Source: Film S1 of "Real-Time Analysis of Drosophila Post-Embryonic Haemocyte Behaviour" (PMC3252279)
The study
The authors take circulating haemocytes (blood immune cells) from Drosophila larvae and white pre-pupae, let them settle on coated or bare glass in a culture dish (ex vivo), and film them to describe their shape, spreading and membrane activity at each life stage and on different surfaces.

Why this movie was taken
It is part of the basic description of haemocytes from white pre-pupae. The cells come from the control strain w1118, were bled into Schneider's medium with 25% fetal bovine serum, and were left for 1 h at 25°C to spread on 0.2% gelatine. Single-panel phase contrast, 63× oil objective; there is no fluorescent marker, and grey levels reflect optical density and thickness. The authors call the middle of a cell, with nucleus and cytoplasm, the centroid region, and the spread sheet around it the plasma-membrane region. One cell is central; parts of others are at the left and top right edges. The image is cropped and enlarged. Stated interval 15 s per frame; the caption says 80 frames but this file has 50, so the total time is unsure. No clock or scale bar.

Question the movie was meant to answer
How do the cell body and the surrounding membrane of a white pre-pupal haemocyte behave over time on gelatine?

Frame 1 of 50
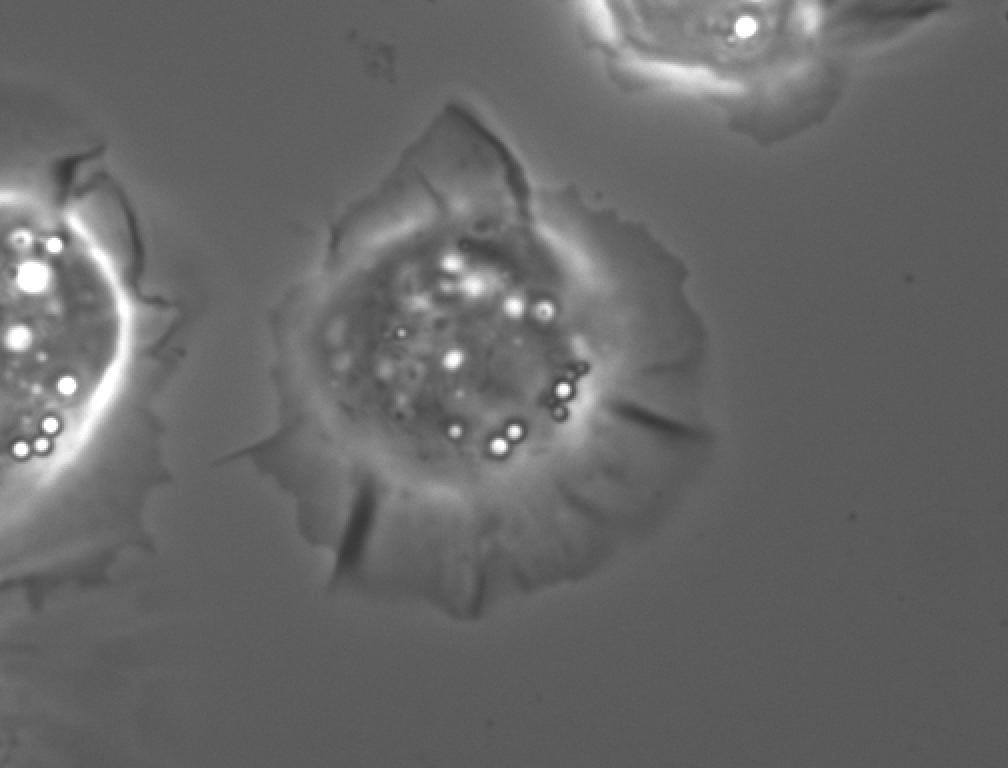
The central cell is a haemocyte, most likely a plasmatocyte, the macrophage-like blood cell that makes up most of the larval and pre-pupal circulation. At the white pre-pupal stage an ecdysone pulse starts metamorphosis, and other work shows that largely sessile larval haemocytes then become highly motile and phagocytic as tissues are remodelled [PMC3863427].

After an hour on gelatine, the cell has attached and flattened around its whole perimeter. Its thick centroid holds the cytoplasm, crowded with refractile vesicles or droplets that could be phagosomes, lysosomes or lipid, since phase contrast cannot separate them. A smoother round area among them is probably the nucleus. Around it lies a thin lamella, which in fly haemocytes is built by Rac- and Arp2/3-driven branched actin and pulled back by actin flow and myosin II.

Dense radial ridges cross this sheet and are probably membrane folds or actin bundles. The sheet rises to a peak with one thickened side, a slender spike trails from another flank, and the margin is scalloped, as if held at some points and slack or withdrawn between them. The neighbours have similar skirts, so this is not one odd cell. The movie will test whether centroid and membrane move together or independently; a single frame cannot say which edges are advancing.

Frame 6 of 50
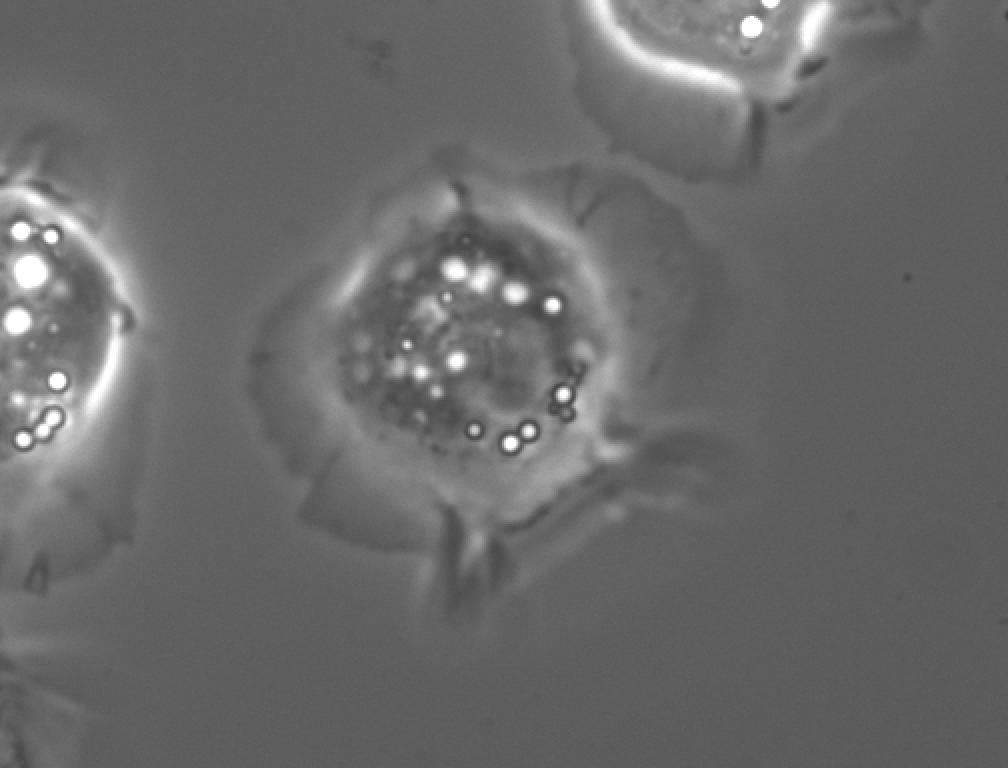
The membrane sheet is remodelling sector by sector while the centroid stays put, so the two regions are behaving largely independently. Within about 75 s at the stated interval, the haemocyte pushes its left and upper-right lamella outward, and their scalloped edges fill into smoother arcs, consistent with renewed branched-actin assembly. Meanwhile the upper peak crumples back, and from about the fourth frame the lower-right margin folds in close to the cell body. The blurred strands left there are probably ruffles lifted off the gelatine, where adhesion gave way to retrograde flow and myosin pull.

The lower-left ridge sweeps sideways until it nearly meets its neighbour, with smooth lamella spreading behind it. Such ridges are therefore mobile folds, more likely bordering advancing and collapsing sectors than fixed actin bundles. The peak's ridge shifts in the same rotational sense, hinting at a wave travelling around the cell.

The droplets only jostle slightly, and the presumed nucleus is clearer. Both neighbours also advance some margins while withdrawing others.

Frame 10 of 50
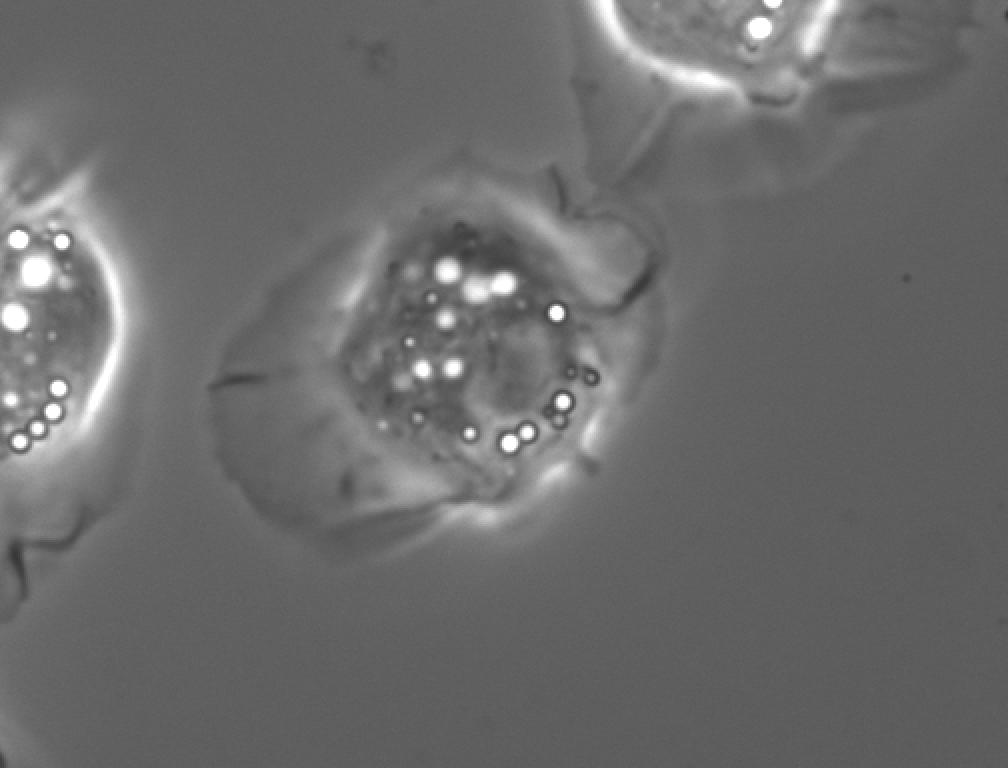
The haemocyte shifts its spread area from one flank to the other while its centroid hardly moves. The lower-right sheet gathers into one thick ridge by the next frame, then collapses onto the cell body within about another 15 s. This fast, folding withdrawal suggests lost adhesion with myosin II pull, rather than slow disassembly at the edge. Meanwhile the left lamella advances steadily.

Collapse then spreads both ways: the ridge sweeps up the right flank, squeezing the upper-right sheet into a small pocket, while the lower-left sector's underside folds back. This weakens my idea of a single wave travelling around the cell. A faint, smooth rim on the right probably marks renewed protrusion behind the collapse.

The upper neighbour's lamella approaches the shrinking sheet and may touch it. Embryonic haemocytes retract on contact, but here the collapse began on the far side, so contact is unlikely to have started it. The droplets only shuffle locally, and lopsided spreading has not yet become migration.

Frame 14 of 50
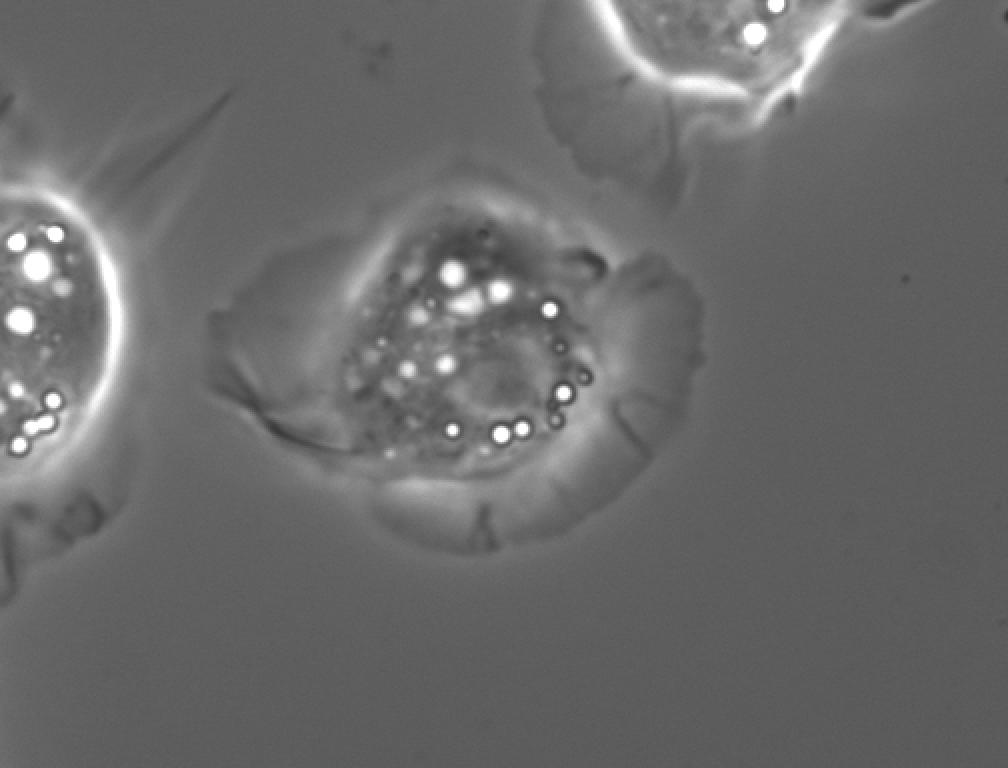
The haemocyte rebuilds its lamella in the sector that had just collapsed. The faint right-hand rim widens with each frame and extends beneath the cell, becoming a smooth, continuous sheet from the upper right flank to the underside in about a minute. This fits renewed branched-actin protrusion and re-adhesion to gelatine, so the earlier collapse did not exhaust that region.

Meanwhile, two collapse fronts move apart around the perimeter. One sweeps through the lower-left sheet until its fold reaches the left tip; the other closes the upper-right pocket, which shrinks to a small dark remnant. New lamella follows behind both. This favours local collapse spreading both ways, with protrusion in its wake, over one rotating wave, perhaps because freed actin and membrane are reused.

Fresh radial folds already cross the new sheet, so they form quickly and may mark where it will next buckle. The centroid and nucleus stay put despite the turnover. The upper neighbour also folds one side while spreading the other.

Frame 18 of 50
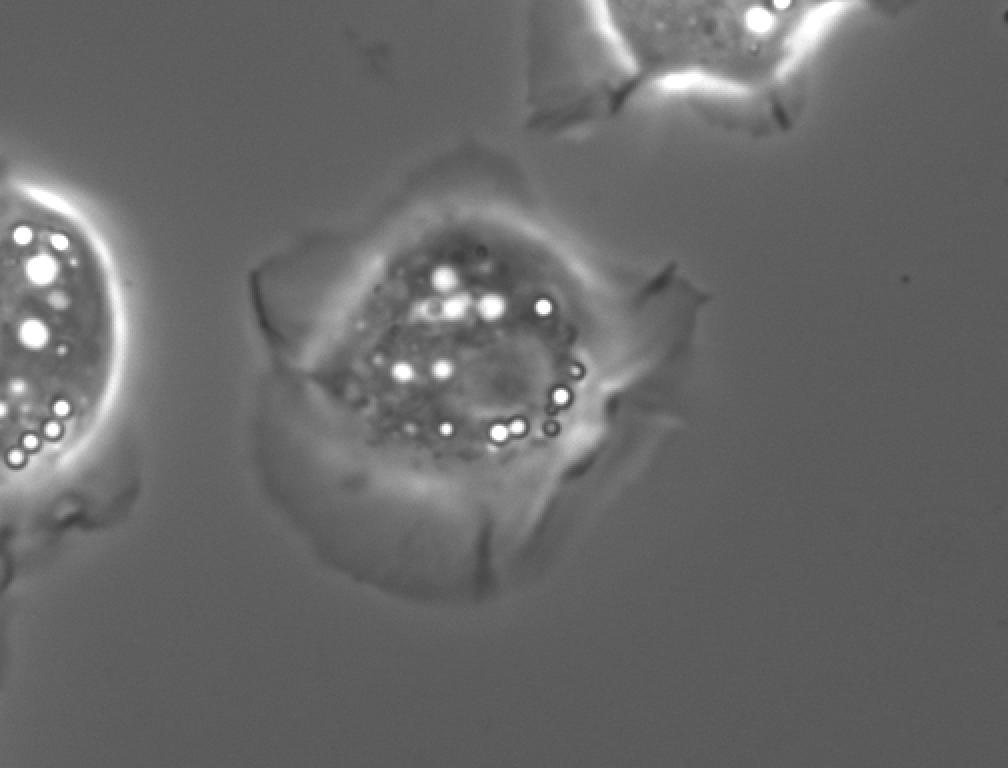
The haemocyte begins a second collapse in the lower-right sector it has only just rebuilt, so this membrane cycles between spreading and withdrawal. The new sheet stays smooth for about 30 s. Its right margin then turns jagged and a fold deepens beside the earlier radial ridge, and within another 15 s the sheet below it is reduced to lifted strands. Edge tension outpacing adhesion is a likely cause. This partly supports my idea that folds mark where the sheet will buckle, although the ridge on the underside persists and now separates the collapse from intact lamella.

Elsewhere, the first two fronts run their course. The left fold climbs, squeezing the old sheet into a narrow flap while broad new lamella fills the lower left behind it. The upper-right remnant disappears, and a fresh lobe grows over the top.

The upper neighbour folds back its facing sheet, so the renewed collapse, again on the far side, needs no contact. The centroid barely moves.

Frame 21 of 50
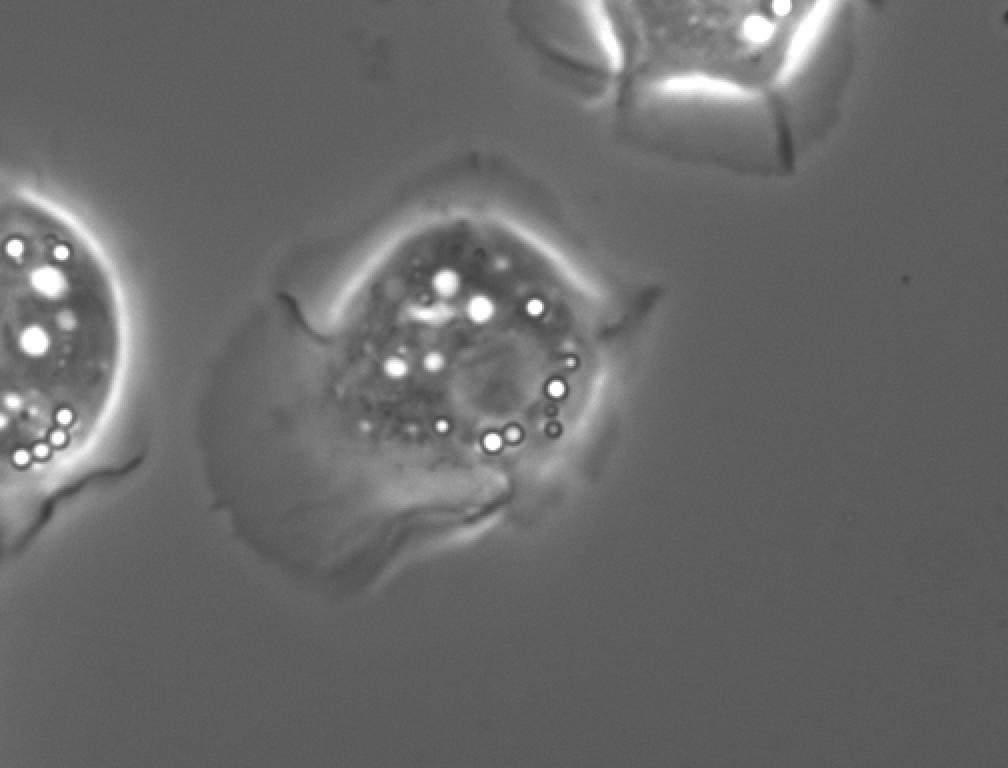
The haemocyte's second collapse completes and spreads in both directions, repeating the first cycle. The lower-right strands gather into one dense ridge within 15 s, and by the next frame most of that flank is stripped back to the cell body. One front runs up the right side and reduces the upper-right flap to a spike. The other passes the underside ridge and drags the lower sheet into a fold moving left, so that ridge was no lasting barrier, as I had suggested.

The same flank has now collapsed twice, roughly three minutes apart at the stated interval. That hints at a local cycle of actin-driven spreading, rising tension and adhesion failure, though two events cannot establish a rhythm. A faint rim is already returning at the lower right.

Meanwhile, the left lamella expands broadly and the top lobe widens, squeezing out the old left flap. The upper neighbour quickly re-spreads its facing sheet between two folds. The centroid still stays put, so turnover remains peripheral.

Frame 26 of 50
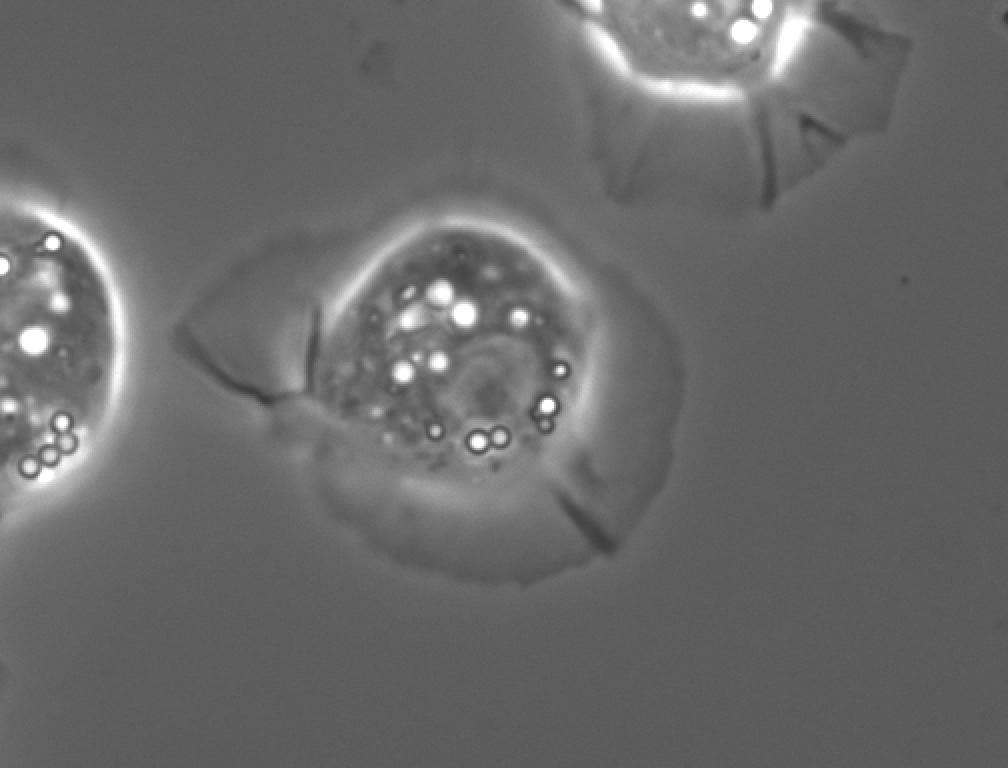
The haemocyte rebuilds the lower-right lamella for a second time, while the leftward collapse front runs on through older membrane. A faint rim widens within about 45 s into a smooth sheet, and by the end it spans the right flank and underside, consistent with renewed branched-actin protrusion and adhesion. The fold ahead of it swings from the underside to the left, compressing the broad left lamella into a narrow flap beside a newly formed ridge.

The other collapse front ends where old membrane runs out: the right-hand spike fades, and the top lobe joins the new right sheet. The old left flap also vanishes without a further collapse. Fronts that start together, spread apart and are followed by new protrusion fit an excitable cycle. However, the two never meet here: one dies out at the upper right while the other is still crossing the left, and the chemistry is invisible.

A fine radial fold in the new lower-right sheet thickens into a dense ridge reaching a pointed margin, possibly the site of a third collapse. The upper neighbour also spreads and folds its sheet. The centroid stays nearly in place, its droplets shifting only slightly.

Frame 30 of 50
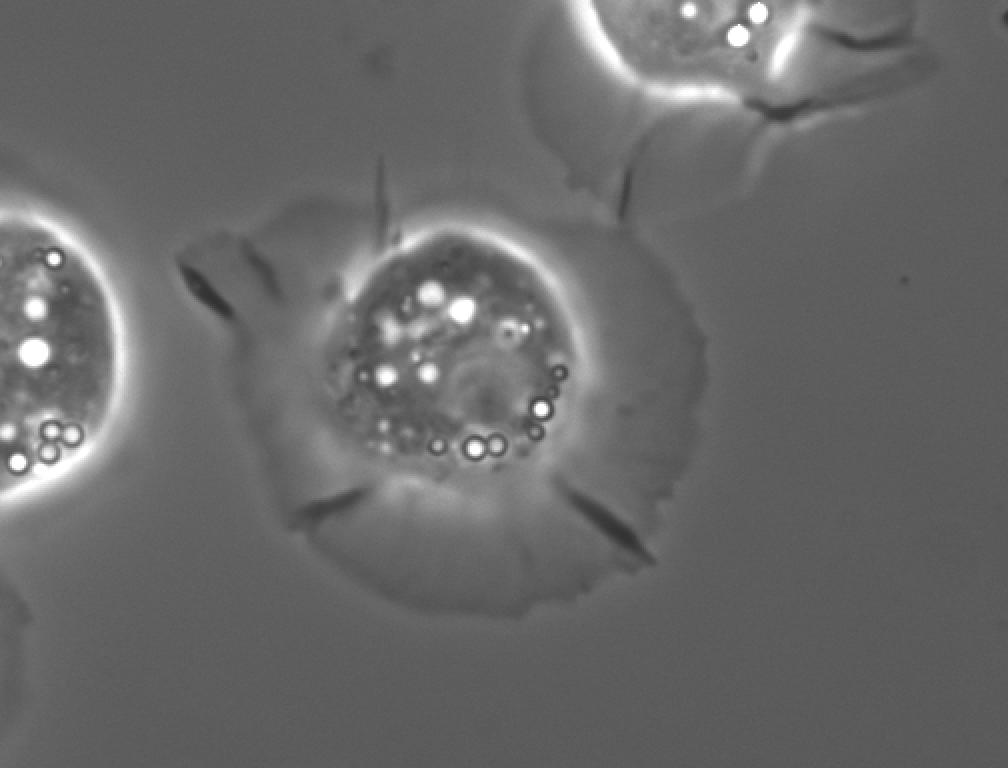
The haemocyte regains lamella around almost its whole perimeter as the second collapse runs out. On the left, the fold breaks into separate ridges within about 15 s and the old flap narrows between them, while new membrane spreads behind it and fills the gap down to the underside within about a minute. Renewed branched-actin protrusion probably drives this.

Dense folds now divide the sheet. A faint lower-left line becomes a thick ridge where the left and lower sectors meet, and a thin spike appears at the top. The lower-right ridge lengthens as the sheet on both sides advances, so a fold can persist for about a minute without immediate collapse. However, the margin beside it is turning jagged, as it did before the second collapse, so tension may be building.

The upper neighbour collapses its right sector and its facing ridge reaches the central cell's margin. If they touch, the central cell shows no retraction yet. The centroid shifts only slightly.

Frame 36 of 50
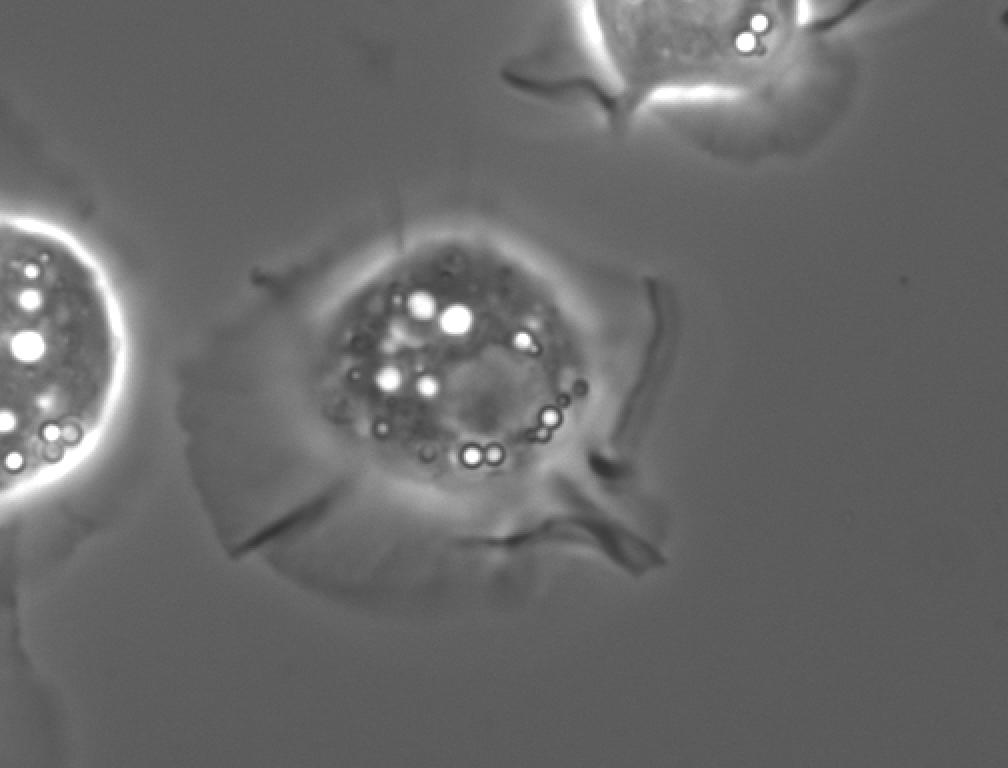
The haemocyte begins a third collapse in the same lower-right sector, about three and a half to four minutes after the second at the stated interval, which strengthens the case for a recurring local cycle. The right margin roughens, caves in just above the long ridge within about 15 s, then curls inward until the remaining flap ends in a dense fold. The lower sheet on the ridge's other side buckles about 30 s later, and its fold runs leftward. The ridge itself still reaches outward at the end, so it probably marks a seam, perhaps anchored at its tip, beside which the sheet fails.

Elsewhere, the left lamella keeps advancing, probably by branched-actin growth, and reduces the old upper-left flap to a small remnant. The lower-left ridge lengthens without collapse, so a fold alone does not trigger withdrawal.

The upper neighbour's facing sheet folds back and a gap opens. Contact may have contributed there, but the central cell's collapse starts well away from that meeting point. Its centroid shifts only slightly.

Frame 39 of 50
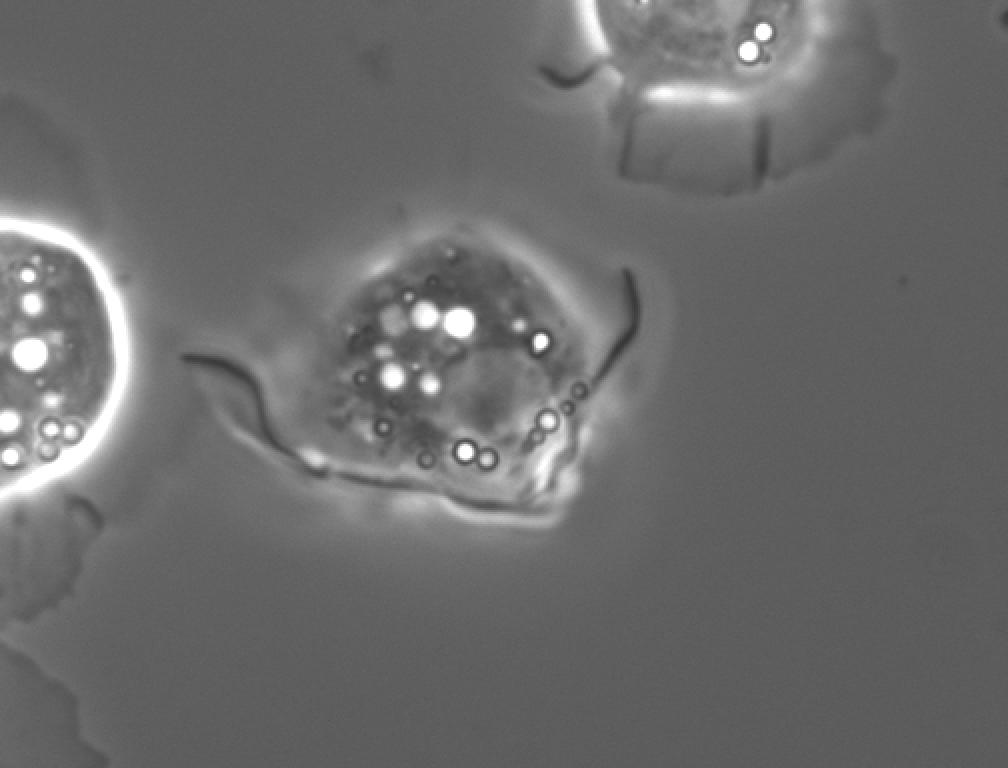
The haemocyte's third collapse strips the membrane from its right flank and underside within about 45 s at the stated interval. In the first 15 s the whole lower sheet hinges inward between the lower-right and lower-left ridges, both of which still reach outward. By the next frame both ridges have been swept into the fold, and the front has entered the left lamella. Such ridges may therefore be held briefly at their tips, but they are not lasting seams or barriers, as I had suggested for the right one. Failure this rapid and this wide suggests adhesions giving way together under actomyosin tension, though neither is visible here.

Withdrawn membrane heaps against the lower-right cell body, while the right fold climbs and shortens to a spike, with perhaps a faint new rim outside it. The old upper-left flap fades. The nucleus and droplets barely shift, so even this large collapse does not drag the centroid along. Meanwhile, the upper neighbour re-spreads its facing sheet between two new ridges, across a clear gap.

